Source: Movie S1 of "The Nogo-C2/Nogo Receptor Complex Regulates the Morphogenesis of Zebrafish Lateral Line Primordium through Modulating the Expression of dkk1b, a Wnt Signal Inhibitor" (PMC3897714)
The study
The authors inject morpholinos against Nogo ligands, receptors and co-receptors into zebrafish embryos and test what this signalling does in the development of the posterior lateral line (PLL), a set of sense organs (neuromasts) that come from a cell cluster called the PLL primordium.

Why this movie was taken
It is the control for three morphant movies. A live CldnB::lynEGFP embryo injected with control morpholino was anaesthetised in tricaine and embedded in 1.5% low-melting agarose. Green is membrane-targeted EGFP driven by the claudin b promoter, which marks the PLL primordium; other green structures also appear and are not labelled. Single panel, confocal z-stacks. Recording started at 28 h post-fertilization. The methods give 30 min intervals over 15 h, but the file has about 41 distinct frames, so the exact interval and end time are unsure. No clock, scale bar or orientation label is seen in the frames supplied.

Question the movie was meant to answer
In a control embryo, what happens over time to the position, shape, size and organisation of the primordium?

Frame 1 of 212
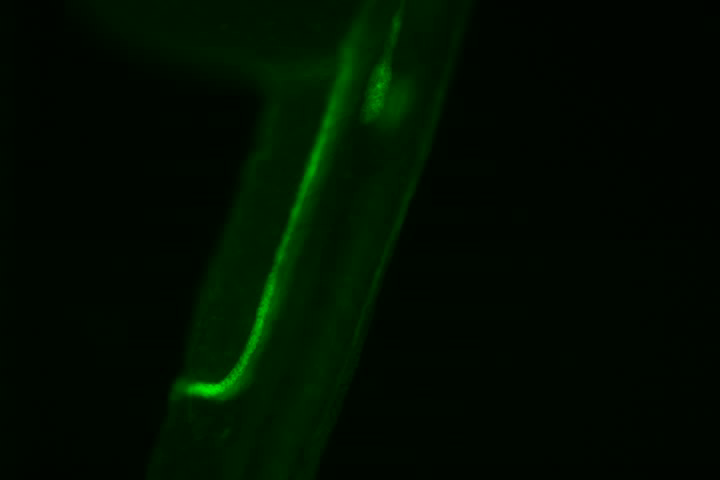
The posterior lateral line primordium is a cohesive cluster of roughly a hundred epithelial cells that travels along the flank from near the ear to the tail tip. In other zebrafish work, its leading cells follow a stripe of the chemokine Cxcl12a using Cxcr4b, while trailing cells express Cxcr7b, which removes the ligand and helps keep the movement one-way. Behind the leading zone, FGF signalling gathers cells into rosettes, which are left behind as neuromasts joined by a thin chain of interneuromast cells. This control embryo sets the baseline for asking whether losing Nogo signalling disturbs that migration or organisation.

At 28 h the CldnB-EGFP-labelled cluster lies near where the yolk ball narrows into its extension. In other work it reaches the level of the anus by about 30 h (PMC1847803), so this embryo is probably somewhat behind that schedule. The cluster is compact and elongated along the body axis, with a blunt tailward front and a trail of labelled cells toward the head, so it is probably already migrating. A small thickening sits in that trail, a little over half a cluster length behind the rear, so cells have probably been left there already; it may be an early proto-neuromast, but no rosette can be resolved. The soft patch beside the cluster is probably the opposite side's primordium, out of focus.

The long labelled tube bending to the ventral edge is most likely the pronephric duct, whose epithelium also carries this reporter in other work (PMC3633931), reaching the cloaca. It offers a landmark for judging migration.

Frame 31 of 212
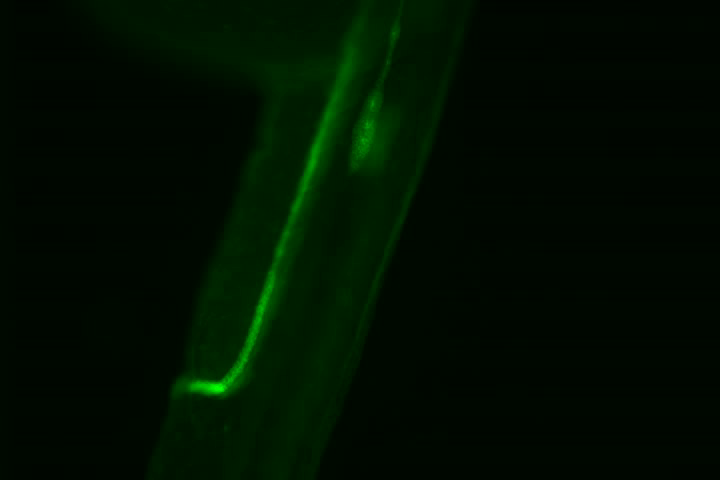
The primordium is migrating tailward as one cohesive group, confirming what its shape suggested at 28 h. Against the pronephric duct, which has barely moved, its front has advanced by a little less than its own starting length, and no cells visibly break away from it. The blurred patch beside it advances in step, level with it, which supports it being the opposite side's primordium, following its own path at a similar pace.

The cluster has also become longer, with its rear tapering into a lengthening, thin chain of labelled cells. Trailing cells are therefore probably slowing and being left behind as interneuromast cells while the front keeps pulling ahead.

The small thickening in the chain has not stopped yet: it drifts tailward by about an eighth of the starting cluster length, more in the first step than in the second, and now lies about one such length behind the rear. Its cells are therefore losing motility gradually. In other work, groups at the trailing edge slow progressively before settling as neuromasts (PMC1847803), and this fits a small proto-neuromast, though its identity is not shown. Brighter membrane spots along the cluster's midline could be the constricted apical centres of rosettes, where CldnB-EGFP-labelled membranes are concentrated in other work, but rosette outlines are not resolved here.

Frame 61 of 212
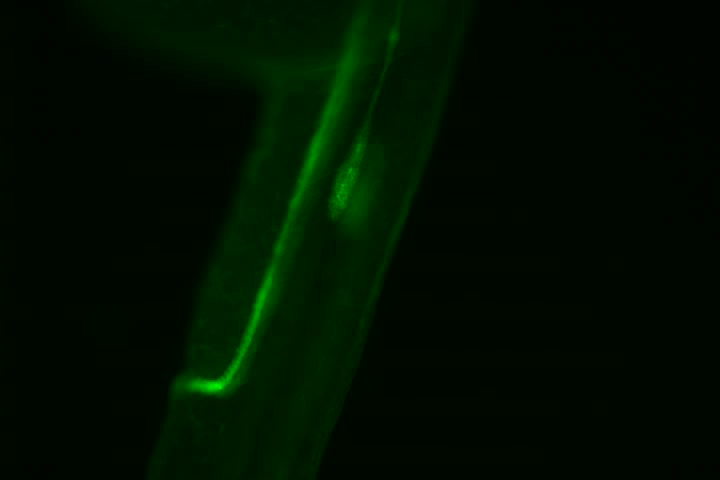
The primordium keeps migrating tailward as one group, its front advancing by roughly two-thirds of its length along a straight path beside the nearly stationary pronephric duct. The apparent pauses between its steps are repeats of the same image, so they are not stalls in migration. The opposite side's blurred primordium advances too and now has its front slightly ahead, having been level before, so the two sides need not move in lockstep.

The rear is narrowing into a slender neck behind a broader, compact body, as the labelled chain lengthens. In other work, trailing cells slow as Wnt activity falls and chemokine responsiveness changes, so this taper probably contains cells about to join the interneuromast chain. The small thickening creeps only a few hundredths of the body's length further tailward while the primordium leaves it behind, so these cells have almost stopped migrating. It looks more compact, as settling cells would, but it remains too small and blurred to identify as a neuromast. Membrane speckles fill the body, without clear rosettes, so the earlier midline reading stays tentative.

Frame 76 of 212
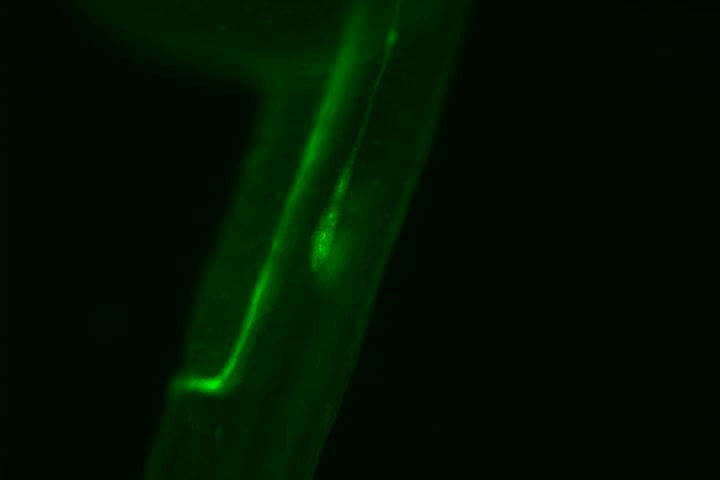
The primordium is still migrating tailward along the same path beside the duct, but its rear is no longer keeping up. The front advances by nearly two-thirds of the cluster's length while the narrow rear part covers about four-fifths of that distance, so the labelled tissue stretches. It now looks like two connected parts: a broad, densely speckled leading body and a slimmer rear segment, with a slight waist between them.

This is probably the start of a deposition step. In other work, a group at the trailing edge slows down progressively while those ahead keep moving, and settles as a neuromast (PMC1847803). Alternatively, the segment may simply thin into interneuromast cells; it is still attached, and no rosette is resolved.

The thin chain remains continuous back to the small thickening, which has now stopped moving tailward, so stretching has not broken cell contact. The blurred opposite primordium also advances, with a faint patch lagging behind it, perhaps its own slower rear.

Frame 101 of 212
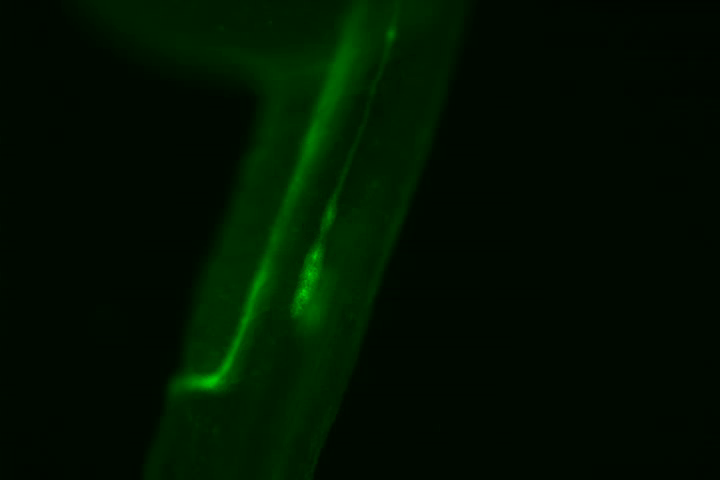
The primordium is shedding its rear. The leading body keeps moving tailward without a stall, advancing about three-quarters of its own length, while the rear segment covers roughly 60% of that distance in two similar steps, so the gap grows through both. The waist between them has thinned to a narrow bridge, and the segment is now a distinct spindle-shaped swelling with a thin neck at each end.

This favours deposition of a cell group over simple thinning into the interneuromast chain, because the cells stay bunched as they lag. In other work, FGF-dependent apical constriction holds such groups together. The segment is still drifting tailward and no rosette is resolved, so it is at most a probable proto-neuromast, and a small one.

The leading body has become slightly longer and slimmer, perhaps because its front pulls against the lagging cells. Labelled contact remains unbroken back to the thickening left earlier, and the opposite primordium still keeps pace, slightly ahead.

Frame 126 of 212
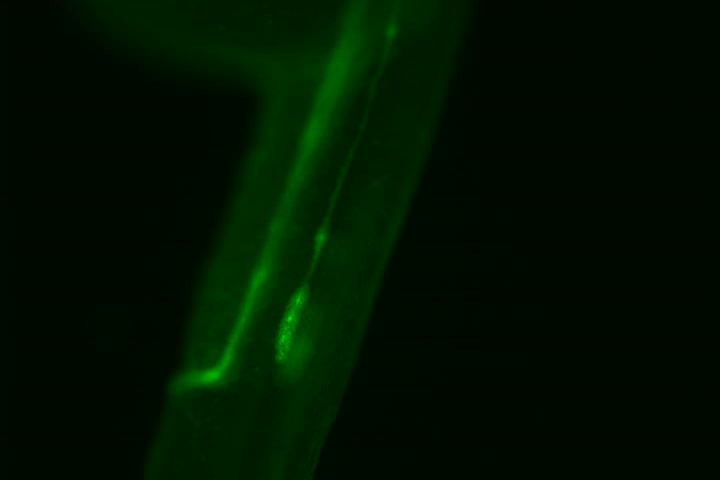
The primordium is completing the shedding of its rear. The leading body advances by about two-thirds of its length, while the lagging segment covers a little under half that distance, and its second step is only about half its first. The bridge between them has stretched into a long thin thread, so these cells are now almost part of the trail.

The segment has also shortened from a spindle into a small compact knot with a tailward taper. Its cells are probably bunching as they lose motility, while some feed the thread as interneuromast cells. It now resembles the earlier thickening, which also drifted, slowed and compacted. Stopping as a bunch fits the progressive slowing of trailing groups that become neuromasts in other work (PMC1847803). Its cells cannot be counted, though, so a small interneuromast cluster remains possible.

Freed of most of this tissue, the body keeps its length and cohesion, so shedding has not stalled migration. Its bright midline spots could be apical centres, but rosettes remain unresolved. It is nearing the cloaca's level, with the opposite primordium still slightly ahead.

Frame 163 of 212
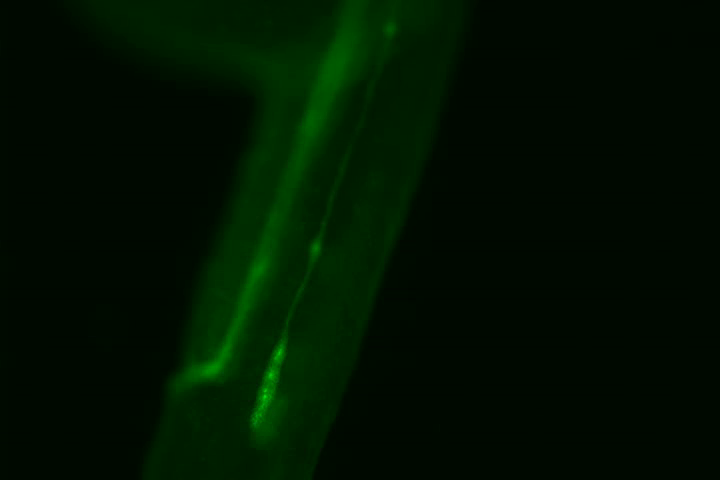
The primordium has left its shed cells behind and is carrying its front past the level of the cloaca into the tail. The front moves at a steady pace, covering roughly nine-tenths of the body's earlier length. The small knot drifts tailward briefly, then holds its place, so its cells have probably stopped migrating. They remain joined to the primordium by a lengthening thread, presumably of interneuromast cells; with no visible growth or rosette, the knot still cannot be called a neuromast.

The body's own rear now falls behind, advancing about three-quarters as far as the front, so the body becomes roughly a fifth longer and slimmer. Several bright spots sit in a spaced row along its midline, with a slight narrowing ahead of the rearmost. This strengthens the reading of successive rosettes with constricted apical centres, although their outlines remain unresolved. The rear unit may be preparing for the next deposition. The opposite primordium still keeps pace.

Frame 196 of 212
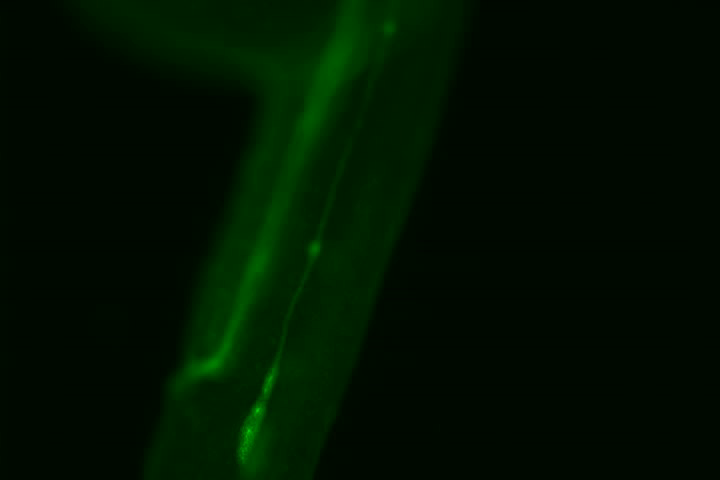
The primordium is beginning what looks like a second shedding step as its front pushes further into the tail, now at a somewhat slower pace. The front advances by about 40% of the body's length, which per image is roughly a quarter less than over the trunk, and the rear unit covers about four-fifths of that distance. The slight narrowing seen before has deepened into a waist, setting off a slim rear unit from a shorter, broader leading body. This is the sequence that preceded the last knot, so it supports the guess that the rear unit was preparing to be left behind. Drag from the lagging cells could contribute to the slowing, but nothing here tests that. The rear unit's bright centre first moves with it, then dims and stretches, so a rosette apex there is less certain than in the leading body, where the spots stay distinct. The unit is still attached and drifting tailward.

The knot shed before the cloaca has stayed put and looks rounder, so its cells have probably settled into a stable cluster. The thread behind the primordium keeps lengthening without breaking, presumably as interneuromast cells spread along it. The opposite primordium's faint blur still travels alongside, near the front.

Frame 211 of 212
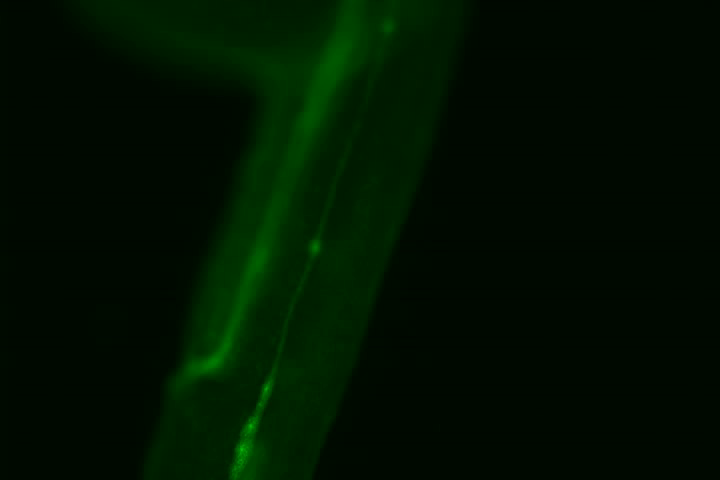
The primordium is pulling away from its rear unit, strengthening the case for a second shedding step. In the single advance seen here, the bright centres of the leading body move tailward together, at the slower pace of the previous two steps, while the rear unit covers a little over half that distance. The gap between them widens by roughly a fifth, and the waist becomes a longer, slimmer neck, so the rear cells are probably losing motility while the front keeps pulling. They still drift tailward and remain attached, so deposition is under way at most. The leading body's bright centres keep their spacing as they move, and a bright spot is again distinct in the rear unit, so successive rosette apices remain the likeliest reading, although no rosette outline is resolved.

The front now reaches the edge of the field, so its shape and the body's full length can no longer be judged. The knot shed before the cloaca stays fixed and small, and the thread remains continuous. The control baseline is thus sustained cohesive migration with stepwise loss of trailing cells; whether those groups become neuromasts is not shown.

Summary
The posterior lateral line primordium migrates as one epithelium and leaves cells behind. In other work, chemokine sensing drives its front, while FGF signalling organises rosettes behind it. The movie starts at 28 h and holds only seventeen different images, each repeated for 12–13 frames. At the stated 30 min spacing it covers about 8 h and ends near 36 h; the 15 h in the methods would need nearly twice that spacing.

From frame 1 to 163, the CldnB-EGFP-labelled primordium advances about five starting body lengths, from the yolk ball's junction with its extension to past the cloaca. A first small group of cells, already in the trail at frame 1, drifts tailward with ever smaller steps and stops by about frame 63. Between frames 61 and 126, rear cells lag, form a spindle and bunch into a second knot, which is fixed from about frame 151. A continuous thread, presumably interneuromast cells, joins these groups to the primordium. From frame 163 to 211 another rear unit narrows and falls behind, still attached. Cells therefore seem to lose motility gradually, with cohesion intact. Both knots may be small proto-neuromasts, but rosettes are unresolved.

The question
The movie answers this partly. Position is clear: the control primordium migrates tailward without reversal or arrest (frames 1, 61, 101, 163), at a fairly even pace over the trunk and about a quarter slower in the last three steps (163–211). Shape is also clear: a compact, blunt cluster becomes longer and slimmer, with waists appearing before rear cells separate (51–126, 163–211). Size is only partly answered. The body narrows as it loses cells, but cells cannot be counted, division is not visible, and the front leaves the field at the end. Organisation is weakest: a row of bright spots about evenly spaced (163–211) suggests successive rosette apices, but outlines are unresolved. The p75, TROY and Nogo-C2/NgRH1a morphant movies also show the primordium migrating tailward, but without a scale, clock or matched starting position their rates cannot be ranked safely against this embryo.

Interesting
Both knots drift before stopping: the first by about a quarter of a starting body length after frame 1, the second by about half after frame 101. Progressive slowing of trailing groups is known from other work (PMC1847803), so deposition here is probably gradual loss of motility, perhaps with towing by the primordium. The drift is clear; its cause is uncertain. Laser-cutting the bridge would show whether the drift needs a pull.

The pronephric duct's bend shifts headward and its straight part shifts toward the ventral side, slowly at first and mostly after frame 61, while its ventral end stays at the cloaca, so the duct cuts its corner as if tightened. In other work, nephron cells migrate collectively toward the head from about 29 h (PMC3399848), so this could be the same process. Confidence is moderate, because focus is lost and the first knot also slides slightly headward after frame 63, which suggests that some trunk tissue moves or straightens. Photoconverting duct cells and tracking them against somites would test it.

The primordium seems late. In other work it reaches the anus at about 30 h (PMC1847803); here it passes the cloaca between frames 151 and 163, about 34 h at 30 min spacing. Slower development at imaging temperature, mounting or staging could explain this. Imaging uninjected siblings at a logged temperature would separate these.

The opposite primordium starts level, gains about a quarter of a starting length between frames 38 and 63, then keeps that lead. Shared developmental timing could explain the similar pace without communication between sides. Confidence is low to moderate, given the blur. Ablating one primordium and timing the other by light-sheet imaging would test independence.

